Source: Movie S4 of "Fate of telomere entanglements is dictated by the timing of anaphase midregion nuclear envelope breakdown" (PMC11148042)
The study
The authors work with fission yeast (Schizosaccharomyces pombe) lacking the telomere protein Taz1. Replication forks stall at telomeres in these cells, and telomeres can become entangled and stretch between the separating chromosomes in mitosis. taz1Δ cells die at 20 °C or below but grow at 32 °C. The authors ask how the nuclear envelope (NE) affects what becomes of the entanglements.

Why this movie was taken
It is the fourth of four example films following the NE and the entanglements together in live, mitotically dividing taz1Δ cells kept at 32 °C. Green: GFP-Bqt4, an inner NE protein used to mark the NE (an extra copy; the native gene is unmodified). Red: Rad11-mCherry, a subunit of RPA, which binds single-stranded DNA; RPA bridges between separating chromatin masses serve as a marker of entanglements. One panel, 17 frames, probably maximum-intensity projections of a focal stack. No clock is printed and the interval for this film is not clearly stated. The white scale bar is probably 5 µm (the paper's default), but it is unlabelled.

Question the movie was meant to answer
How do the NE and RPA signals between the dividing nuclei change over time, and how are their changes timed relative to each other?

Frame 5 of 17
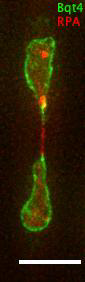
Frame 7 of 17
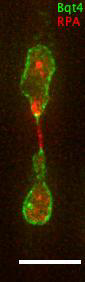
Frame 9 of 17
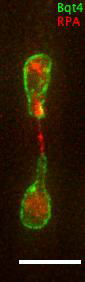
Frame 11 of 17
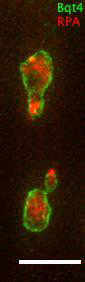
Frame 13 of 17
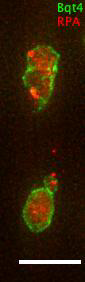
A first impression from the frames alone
The thread thins at one end, then its RPA collapses onto the opposite daughter while a very faint strand remains. Seen: in frame 9 the thread is very faint beside the RPA-rich nucleus. In frame 10 a compact focus sits on the other daughter's stub, with a barely visible, slightly curved strand still reaching the RPA-rich cluster. In frame 11 no strand is detectable and the stub has shortened and swung sideways. Far ends barely move, so spindle-like separation does not explain the break. Inference: release may occur in steps near the RPA-rich end, with one of several strands going first, or the single-stranded stretch may recoil and leave mostly double-stranded DNA that RPA cannot show. This would separate partial from complete resolution.

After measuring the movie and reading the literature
DNA bridge's protein coat collapses before full release
In one of four filmed yeast cells, most of the RPA protein on a DNA thread joining the two new nuclei gathered into a dot at one end while a faint strand still crossed the gap, and one frame later that strand was almost gone and the gap had widened.

The tests that would settle the mechanism are missing: no DNA marker, no single focal planes, no stated interval for this film. The count is also small: the intermediate is seen in one frame of one of four movies.

When these yeast nuclei separate, a thread of RPA-coated DNA remains stretched through the cytoplasm. Does it go in one snap or in steps?

In frame 9 the thread is intact. It is dim beside the upper, RPA-rich nucleus, but so it was in frames 6 and 7; this is not a fresh warning of release. In frame 10 the thread signal falls from 10155 to 2279 and a focus appears on the lower nucleus's stub, holding about 75% of what was lost. RPA has mostly moved, not faded. A faint strand still crosses the gap: ridge score 24.6 against at most 6.4 off-axis, down from about 86. It is absent in green and follows the stub's new position, so it is neither bleed-through nor a compression ghost. In frame 11 the score is 6.8 against 3.9, a trace rather than nothing, and in frame 12 it is gone. The envelope gap was 26-39 pixels in frames 4-10 and opens to 58 in frame 11 while the outer nuclear limits hardly move. That fits a link holding until after frame 10.

I first read the joint shift of both tips in frame 10 as evidence of coupling. Across the movie the upper tip jumps as much in other frames, so I withdraw it. Red specks beyond the stub in frame 13 also warn that material may persist out of view.

One-sided collapse occurs in three of four movies (S4, S1, S3), and its direction relative to the RPA cluster differs between them. The residual strand does not repeat: the same test finds the thread in S1, S2 and S3 but no strand in the first frame after its loss. S1 is at two-minute steps, so this does not disprove a brief stage.

Best reading, about 40%: in this cell most RPA-coated DNA frees first and a thin RPA-poor link second. Rivals are contraction of one continuous link, or a single break caught during the focal sweep, since images are 16-plane maximum projections. Recoil, strand number and chemistry are untested.

The paper mentions an asymmetric RPA globule and displays one-sided collapse (Fig. 3a) and a focus with a thin strand (Fig. 1b), but scores only timing. Figs 2, 4 and 5 show no RPA bridge. Nearest outside work describes RPA-coated recombination bridges that break at division. This is a modest, single-cell new case of a known kind.

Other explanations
(1) One continuous link whose RPA-rich segment contracts or slides to the lower anchor, then a single break. For: RPA was already sparse by the cluster in frames 6, 7 and 9; gap not widened in frame 10. Against: needs about 20 px of bright material compacted onto the stub. About 27%.
(2) Capture artefact: one break during the focal sweep, so a projection shows the late focus and dim earlier strand. For: projections confirmed; intermediate seen in only 1 frame of 1 of 4 movies. Against: the strand follows the new stub position and the stub is not doubled. About 26%; cannot be tested on a projection.
(3) RPA unloads from an unchanged strand and rebinds at the stub. Against: a compact focus takes most of the signal and the gap opens next frame. About 7%; needs a DNA marker.
(4) Noise, green bleed-through, codec ghost, bleaching: tested and rejected.

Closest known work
Nearest: PMC11148042 (source, opened in parts): same bridges, with asymmetric globule in text and one-sided collapse visible in Figs 1b and 3a. Left as new: one measured frame in which the collapsed focus and a faint spanning strand coexist before the gap opens.
PMC6226235 (opened, passages): recombination-derived ultrafine bridges in human cells become RPA-coated ssDNA and are thought to break in telophase/cytokinesis; same kind of structure, other organism, no two-step release in the passages found.
PMC8565832 (opened, passages): review, single-stranded HR bridges are broken upon division; no recoil found.
PMC6316547 (opened, passages): bridge review, unwinding and cleavage; no recoil found.
PMC11228871 (opened; words RPA, recoil, asymmetr, globule, retract gave no match): sister genetic screen.
The earlier Rif1/taz1 study (ref. 8) was not found by search and not read.

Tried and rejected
Noise: off-axis lines and later frames. Green bleed-through. Ghost of frame 9: path differs. Pole separation: outer limits nearly fixed. Bleaching: total red does not fall in frames 6-12. Frame 9 thinning as a fresh pre-release step: rejected, also in frames 6 and 7. Same-direction shift of both tips in frame 10 as proof of a coupled link: rejected, within the jitter of other frames. Residual strand in other movies: 0 of 3. Collapse always away from the RPA cluster: rejected, S1 and S3 collapse toward the daughter with a tip focus.

